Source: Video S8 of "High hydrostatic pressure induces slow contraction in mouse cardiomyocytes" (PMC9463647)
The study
The authors isolate live ventricular cardiomyocytes from adult male C57BL/6J mice, place them in a pressure chamber on a microscope, and examine cell shape, sarcomere length and intracellular calcium at ambient or raised pressure.

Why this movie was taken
It is the high-pressure (20 MPa) recording of the calcium-imaging experiment; a companion movie was taken at ambient pressure (0.1 MPa). The cell is loaded with the calcium dye Cal-520 AM and kept in normal Tyrode solution at room temperature. Single panel, grayscale: dye fluorescence, brighter when cytosolic calcium rises, although brightness can also depend on cell thickness, dye concentration and bleaching. Images were acquired at 10 frames per second; the printed clock runs from 00:00 to 00:29 (about 30 s). The exact moment of pressure application relative to the first frame is not stated. Scale bar 20 µm.

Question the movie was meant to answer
What, if anything, happens to the cytosolic calcium signal and to the shape of a cardiomyocyte during exposure to 20 MPa?

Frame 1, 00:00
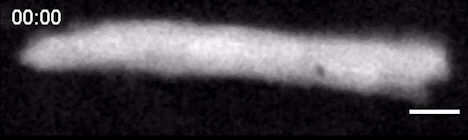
This is a single ventricular cardiomyocyte, a cell built to convert a calcium pulse into shortening. In normal excitation, known from other work, depolarisation opens L-type channels along the T-tubules. The entering calcium triggers ryanodine receptors to release much more from the sarcoplasmic reticulum, and calcium binding to troponin lets myosin pull on actin. SERCA and the sodium-calcium exchanger then clear the calcium, and the sarcomeres relengthen. Cal-520 reports the calcium step, and the cell outline reports the mechanical one. The experiment asks whether 20 MPa disturbs either: pressure could alter channels, pumps or membranes and so raise calcium, or act on the actomyosin machinery directly, shortening the cell without a calcium rise.

At this moment the myocyte looks relaxed and intact. It keeps a slender rod shape, roughly 170 µm long and 20 µm wide, with one blunt, stepped end that probably once met a neighbour at an intercalated disc. Dye fills the whole cell fairly evenly, with no bright wavefront or local hot spot, so no calcium wave is evident; slightly brighter middle regions may simply be thicker. One frame of a single-wavelength dye cannot give absolute calcium, and pressure may already be on, so this is a reference rather than a proven pre-pressure baseline.

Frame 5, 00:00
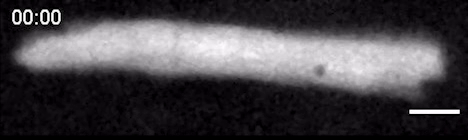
The myocyte stays mechanically quiet over these roughly 0.4 s, with no evidence of a contraction. Both ends shift about 2 µm in the same direction, toward the tapered end, mostly in the last tenth of a second. The length stays near 170 µm, whereas active sarcomeres would draw the two ends toward each other. The small dark spot does not travel with the cell, so it probably lies outside it, which supports passive sliding. A nudge from fluid or chamber movement, perhaps linked to pressurisation, is a plausible but unproven cause.

Cytosolic calcium also shows no clear event. In other work, a triggered release from the sarcoplasmic reticulum makes Cal-520 brighten strongly along the whole cell within tens of milliseconds, and a spontaneous wave sweeps along it as a front. Neither appears here; the slightly crisper, brighter texture after the shift could come from a small focus change. So far, calcium handling and the contractile machinery both look at rest.

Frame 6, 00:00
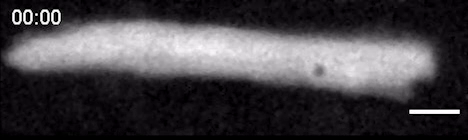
The myocyte is still being carried passively and is not contracting. Both ends, including the stepped one, move about 4 µm further toward the tapered end, and the length holds at roughly 170 µm. With about a hundred sarcomeres in series, even a 5% shortening of each would take some 8 µm off the cell, so any net shortening must be well below that. The dark spot again stays put as the cell slides past it, which strengthens the view that it lies outside the cell.

Uniform hydrostatic pressure squeezes equally from all sides and would not by itself push a cell sideways. Fluid flow or chamber movement during pressurisation is therefore a likelier cause, though the frames cannot show when pressure rose.

Cal-520 shows no whole-cell surge or travelling front. The blunt end looks softer and perhaps slightly dimmer, probably from defocus, so there is no sign yet of calcium release.

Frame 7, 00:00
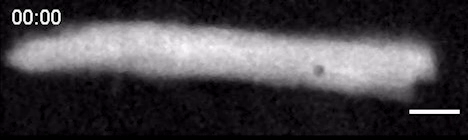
The myocyte has stopped sliding and still holds its resting length. Over this tenth of a second neither end moves by more than about 0.5 µm, and the length stays near 170 µm. A contraction would bring the two ends together, so the sarcomeres are probably holding their length, although individual striations cannot be resolved here. The cell does not spring back to where it started. A single push of roughly 5-6 µm that ends as quickly as it began fits a brief jolt of fluid or chamber, as pressurisation might give, better than sloshing, but the frames do not show when pressure rose.

Cytosolic calcium also shows no event. The whole cell has dimmed by about 2% during the slide, the opposite of what sarcoplasmic reticulum release would do to Cal-520. A small change of focus or of position in the light is the likelier cause. No advancing front appears.

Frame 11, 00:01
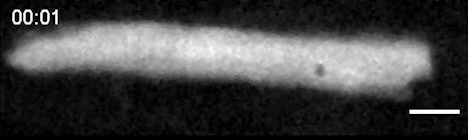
The myocyte begins to shorten. Until now its two ends moved together. Over these roughly 0.4 s the stepped end draws inward by about 1.5 µm in small steps, each in the same direction, while the tapered tip stays put and then moves slightly inward. Length falls from about 170 to 168 µm, roughly 1%, or about 0.02 µm per sarcomere if shared evenly. The change is small but exceeds the scatter between frames.

Cal-520 shows no accompanying whole-cell rise or travelling front, and instead dims by a further 1-2%. This does not look like a twitch driven by sarcoplasmic reticulum release, which in other work is much larger and faster. Weak, calcium-independent actomyosin activity is one possibility. However, the cell has only just been jolted, so a slight tilt or roll could produce part of the apparent loss. Continued approach of both ends would favour active shortening.

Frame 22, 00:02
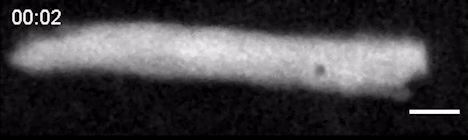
The myocyte shortens from both ends, in stages rather than smoothly. Over about a second the stepped end draws in by roughly 1.5-2 µm and the tapered tip by about 1 µm, while the presumed external dark spot stays put. Most of this comes in the first 0.3 s. The cell then holds almost steady for about 0.7 s, without rebound, and the stepped end starts inward again in the last tenth of a second. Length falls from about 168 to 165-166 µm, some 2-3% from the start. The approach of both ends strengthens the hint of shortening and weakens the tilt explanation. The pause could mean that activation stalls, or that the cell sticks to the chamber floor and then slips.

Cal-520 shows no matching whole-cell rise or wave. A normal twitch, in other work, would follow a calcium surge and relax within a second. Bulk compression is also too weak: 20 MPa shrinks water by only about 1% in volume, or 0.3% in length. Pressure may therefore be promoting myosin attachment or thin-filament activation directly, but a calcium rise too small for the dye to reveal remains possible.

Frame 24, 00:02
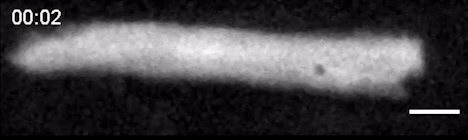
The myocyte leaves its pause and shortens much faster, by more than 2 µm in about 0.2 s, or over 10 µm per second. The stepped end draws in by nearly 2 µm in two successive steps, and the tapered tip creeps inward by about 0.5 µm. Length falls to around 163 µm, roughly 4% below the start. The unequal movement of the two ends could mean that the tapered tip grips the chamber floor more firmly, or that a little drift is superimposed. A sudden gain in speed fits either a growing number of attached crossbridges or release of a stuck contact.

Cal-520 still shows no whole-cell surge or front at the moment of this acceleration; brightness changes by about 1%, like the flicker between neighbouring frames. A calcium transient strong enough to drive a twitch should have been visible here. Sarcomeres are probably shortening without a detectable calcium transient, consistent with pressure acting on actin-myosin interaction, though a small calcium rise remains possible.

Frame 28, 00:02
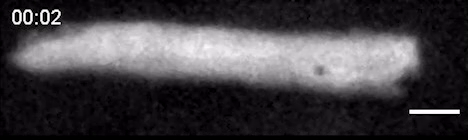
The myocyte is still shortening without relaxing, again in steps. Over about 0.4 s the stepped end is drawn in by some 2-2.5 µm: a clear step in the first tenth of a second, roughly 0.2 s of near standstill, then another step at the end. The tapered tip moves in by about 1 µm, mostly with the first step. Length falls to about 160 µm, roughly 6% below the start, which would be about 0.1 µm per sarcomere if shared evenly. The stepped end also blurs, so a small tilt may exaggerate the last step. The stop-and-go course could reflect patches of the cell sticking to the floor and slipping, or groups of sarcomeres shortening in turn.

Unloaded twitches, in other work, shorten far faster and relengthen, so sustained or growing crossbridge attachment fits better. Cal-520 brightens patchily along the middle and at the stepped end, but only within frame-to-frame flicker, with no cell-wide surge or travelling front. Pressure probably favours actin-myosin interaction without a large calcium release, although slightly raised calcium, or greater calcium sensitivity of the filaments, remains possible.

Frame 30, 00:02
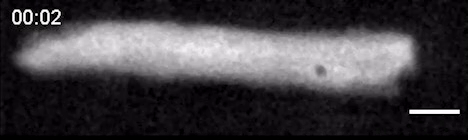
The myocyte keeps shortening, and now both ends are clearly pulled inward, one after the other. Over about 0.2 s the main face of the stepped end draws in by some 2 µm, mostly in the first tenth of a second, and the tapered tip by roughly 1 µm, mostly in the second. Length falls to about 157 µm, some 8% below the start, or around 0.14 µm per sarcomere if shared evenly. The dark spot barely moves, so drift cannot explain ends approaching from opposite sides. The tip's movement argues against a firm, lasting grip on the floor, although the alternation of the two ends would fit brief sticking and slipping.

At roughly 15 µm per second this is still probably far slower than an unloaded mouse twitch. Cal-520 shows no cell-wide surge or front, although a cell becoming shorter and thicker could itself brighten slightly. Crossbridges are probably cycling along much of the cell without a detectable calcium transient; pressure acting on the thin filaments or myosin would fit, but a small calcium rise remains possible.

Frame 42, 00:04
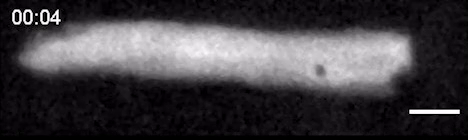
The myocyte keeps shortening from both ends, but the fast phase is over: the rate drops about sixfold, to roughly 2 µm per second. Over about 1.2 s the stepped end and the tapered tip each draw in by some 1-1.5 µm, with no relengthening. Length falls to about 154 µm, some 9% below the start, or about 0.16 µm per sarcomere if shared evenly. The nearly equal inward pull again rules out drift. The cell has also become 3-4% wider than at rest. A cell of constant volume that shortens by 9% should widen by about that much, so the myofilament lattice is probably spreading as the sarcomeres shorten, and the cell is not simply tilting out of view. Compressed titin and cytoskeleton may now be resisting the crossbridges more.

Cal-520 briefly shows a faint brighter band across the tapered half, about 6% above its surroundings. It lasts only a frame or two and does not sweep along the cell, so it is not evidence of a calcium wave. Shortening that outlasts a normal twitch without a surge still favours pressure-driven crossbridge or thin-filament activation, though a modest calcium rise remains possible.

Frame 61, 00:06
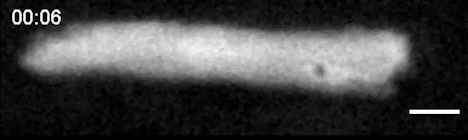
The myocyte is still shortening, but ever more slowly, at about 1 µm per second. Over nearly two seconds the stepped end draws in by about 1-1.5 µm, while the tapered tip moves less. Length is now about 152 µm, between 10 and 11% below the start, and the cell has widened a little further.

Crossbridge pull is probably approaching balance with the restoring force of compressed titin and cytoskeleton. The absence of relengthening implies that crossbridges remain engaged, since those elastic elements would otherwise push the cell back out. Rigor from ATP loss could also hold a cell short without a calcium surge, but the frames cannot test it.

Cal-520 shows neither a sustained rise nor a wave, and the softer stepped end is probably slight defocus. Persistent shortening therefore still favours direct filament activation, with a small calcium rise or greater calcium sensitivity still possible.

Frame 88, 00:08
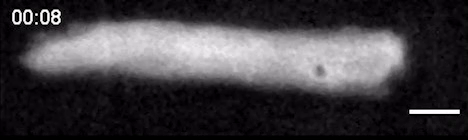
The myocyte is still shortening slowly, at a little under 1 µm per second. Over a little more than two seconds the stepped end draws in by about 1.2 µm and the tapered tip by 0.5-1 µm. Length falls to about 150 µm, nearly 12% below the start, or about 0.2 µm per sarcomere if shared evenly. The cell is now about 6% wider than at rest, close to what constant volume would require if it thickened equally in width and depth.

Continued creep without relengthening suggests that crossbridges are still gaining ground against the elastic restoring force, through cycling or progressive recruitment. Static rigor alone would hold length, although developing rigor could still shorten the cell.

The tapered end keeps its shape and brightness as it is drawn in, so bending or rolling contributes little. Cal-520 again shows no sustained rise or travelling front, so direct filament activation remains favoured, with a small calcium rise not excluded.

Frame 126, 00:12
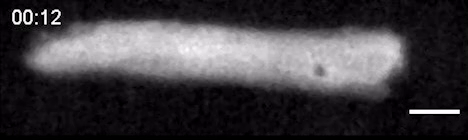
The myocyte is holding its shortened state, and shortening has almost ceased. Over roughly four seconds the tapered tip retreats gradually by about 0.7-1 µm, while the main face of the stepped end barely moves. Length is around 149 µm, about 12% below the start, and the rate has fallen to about a fifth of the previous one. Neither end relengthens, so crossbridges are probably still resisting the elastic recoil.

Sarcomere geometry may explain the slowing. If the sarcomeres began near 1.8 µm, a typical resting value from other work, they would now average about 1.6 µm, close to thick-filament length. Z-discs would then begin to press on the thick-filament ends, and overlapping thin filaments and compressed titin would oppose further sliding. Fading activation could also slow it, but the frames cannot separate these.

Cal-520 brightens patchily in the middle of the cell and fades again within flicker, without a sustained rise or travelling front. Holding a short length for seconds without a visible transient still favours direct filament activation, though a small steady calcium rise or developing rigor remains possible.

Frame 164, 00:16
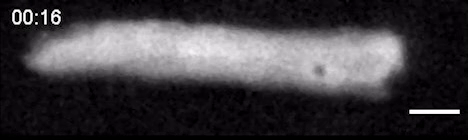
The myocyte has all but stopped shortening and is holding its contracted length. Over about four seconds neither end moves clearly beyond measurement error: the main face of the stepped end stays in place, and the tapered tip creeps by 0.3 µm at most. Length remains near 149 µm, about 12% below the start, so a plateau is well supported.

Attached crossbridges are probably balancing the recoil of compressed titin and cytoskeleton. Strongly fading activation should let that recoil relengthen the cell, so the steady length weakens that explanation. It fits the geometric limit suggested earlier, but a static rigor state would look the same.

The tapered end keeps the same width and brightness, so the cell is not visibly rolling. Cal-520 shows only brief patchy brightening, with no sustained rise or wave, so the hold still needs no visible calcium transient, though a small steady elevation remains possible.

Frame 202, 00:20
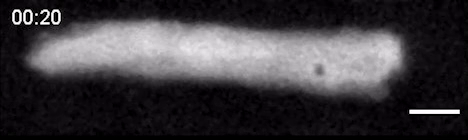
The myocyte is still holding its contracted length, which extends the plateau to about eight seconds. Neither end moves by more than about 0.2 µm, within measurement error. Length is about 149 µm, 12-13% below the start, and the cell stays about 7% wider than at rest.

The kind of hold also narrows the causes. In other work, calcium-overloaded myocytes often fire repeated waves and may round up, and ATP-depleted cells in rigor usually shorten much further, often by about a third. This cell shows no Cal-520 wave or sustained rise, and it keeps its rod shape without visible blebs. Severe overload or full rigor is therefore less likely, and crossbridges are probably held on by direct filament activation. A small steady calcium rise remains possible, since bleaching could mask it.

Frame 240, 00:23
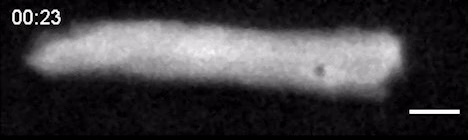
The myocyte holds its contracted length of about 148-149 µm, 12-13% below the start, and the plateau now spans roughly eleven seconds. Neither end shows a lasting shift beyond about 0.3 µm, so there is no relengthening and no new bout of shortening.

Cal-520 brightens over the whole cell by about 1-2% near 00:21-00:22 and then returns to its earlier level. The rise is almost equal from tip to stepped end, does not travel, and is not followed by any change in length, so a small change of light or focus is likelier than sarcoplasmic reticulum release. Otherwise the dye shows only flickering texture.

Crossbridge force and elastic recoil therefore probably remain in balance. This continues to favour direct activation of the filaments, but a steady, slightly raised calcium level or a partial rigor-like state would look similar. Seeing whether the cell relengthens when pressure is released, or when myosin is inhibited, would help separate these; holding still cannot.

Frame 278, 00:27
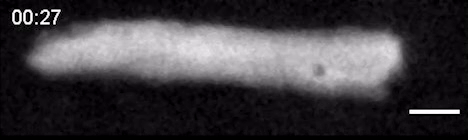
The myocyte did not measurably change: it holds its contracted length of about 148 µm, nearly 13% below the start, and the plateau now spans about fifteen seconds. Both ends stay within about 0.5 µm.

The cell also keeps its Cal-520 and its outline. A badly ruptured membrane would let dye escape and calcium flood in, which in other work drives violent hypercontracture, so gross membrane damage is an unlikely cause of this steady hold. The mid-cell patch that brightens and fades stays in one place and is within flicker, so no calcium wave has started. Crossbridges probably remain engaged against elastic recoil, with direct filament activation still favoured. A small, steady calcium rise or a partial rigor-like state cannot be excluded.

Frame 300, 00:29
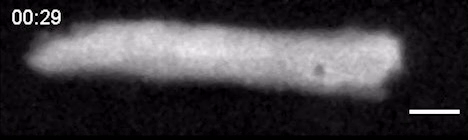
The myocyte did not measurably change: it ends the recording still contracted at about 148 µm, nearly 13% below its starting length, after a hold of about seventeen seconds in which it lost less than 1% more. Both ends stay within about 0.5 µm, so crossbridges probably remain engaged against the recoil of compressed titin and cytoskeleton. The mid-cell Cal-520 patch brightens and fades in place, within flicker, and no wave or cell-wide rise develops.

Over the whole movie, the cell shortened from both ends, fastest between about 00:02 and 00:03, then ever more slowly until it held without relaxing or rounding up. It widened by about 7% meanwhile, as a cell of nearly constant volume would. No visible calcium transient preceded or accompanied this. That separation of shortening from calcium release favours pressure acting on myosin or the thin filaments. It is not proof: a small steady calcium rise, greater filament calcium sensitivity or partial rigor could look similar, and the pressure timing is unknown. A comparison with cells at ambient pressure is needed to attribute the shortening to pressure.

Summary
A ventricular myocyte normally shortens when sarcoplasmic reticulum calcium release lets myosin pull on actin, and it relengthens once that calcium is cleared. Here shortening occurred without a visible release. About 0.4 s into the recording the whole cell slid 5-6 µm in one direction at constant length, about 170 µm, and did not slide back, probably because of fluid or chamber movement. From just before 00:01 both ends approached each other in stages: a first 2% step, a pause of about 0.7 s, then a faster phase from about 00:02 to 00:03 at roughly 10-15 µm per second. Shortening then slowed steadily. Length was about 157 µm by 00:03, 150 µm by 00:08 and 148-149 µm from 00:12, nearly 13% below the start at the end. The cell widened by about 7%, as expected at nearly constant volume, and held its short length to 00:29 without relaxing, rounding up or visibly blebbing.

Cal-520 showed only small patchy flicker, with no sustained rise or travelling wave. Crossbridges probably shortened the sarcomeres until compressed titin, cytoskeleton and filament packing balanced their pull. Pressure may have promoted this by acting directly on myosin or the thin filaments, but that is an inference.

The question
Partly answered. During this 20 MPa recording the myocyte shortened by about 13% and stayed short, without a visible calcium transient or wave. The frames at 00:00, 00:03 and 00:08 show the two ends drawing together; 00:12 and 00:29 show the hold. Cal-520 dimmed by about 4% during and just after the slide, then by another 3% over the rest of the movie, and never rose by more than 1-2% across the cell. In another calcium recording from the same study, waves cross a cell at a few tens of µm per second and at least double the local dye signal, so an event of that kind would have been seen. A small steady rise could be missed, because bleaching lowers the signal while thickening raises it; in a companion cell that did not shorten, the dye lost about a fifth of its brightness in 30 s.

Cause is less clear. In the ambient-pressure companion without dye (Video S1), the cell neither jumped nor visibly shortened in three minutes. In the companion at 20 MPa with the myosin inhibitor BDM (Video S6), the cell jumped early on but kept its length within about 1-2%. Both fit pressure acting through actomyosin, but BDM is not selective and these are single cells. The calcium companions print no pressure, and one of them also contains a slowly shortening cell, so they do not settle it. The moment of pressure application is unknown, and pressure release is not shown.

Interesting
1. Shortening came in stages, with pauses and steps of about 0.1 s, before a slow creep to a plateau. This could reflect gradual crossbridge recruitment meeting rising elastic resistance, or a cell that sticks to the floor and slips. The time course is clear, but the mechanism is a guess. Pressure steps with a synchronised sarcomere-length readout, with and without a myosin inhibitor, would test it.

2. The stepped end moved inward more than the tapered tip, about 14 against 8 µm. Uneven adhesion, residual drift or regionally unequal sarcomere shortening could explain this. Confidence in the asymmetry is moderate, and low for its cause. Tracking striations or surface beads in many cells would separate these.

3. The cell held its short length for over fifteen seconds without waves or rounding up. That suggests limited, balanced activation rather than calcium overload, with moderate confidence; partial rigor remains possible. In skeletal muscle, pressure up to 10 MPa does not change the force of resting fibres but potentiates submaximal contractions (PMC10003533). If heart cells behave alike, pressure may have amplified filaments that were already slightly active at resting calcium. Releasing pressure would test reversibility, while ratiometric calcium dye, ATP measurement and skinned cells at fixed calcium would distinguish calcium, energy and direct filament effects.

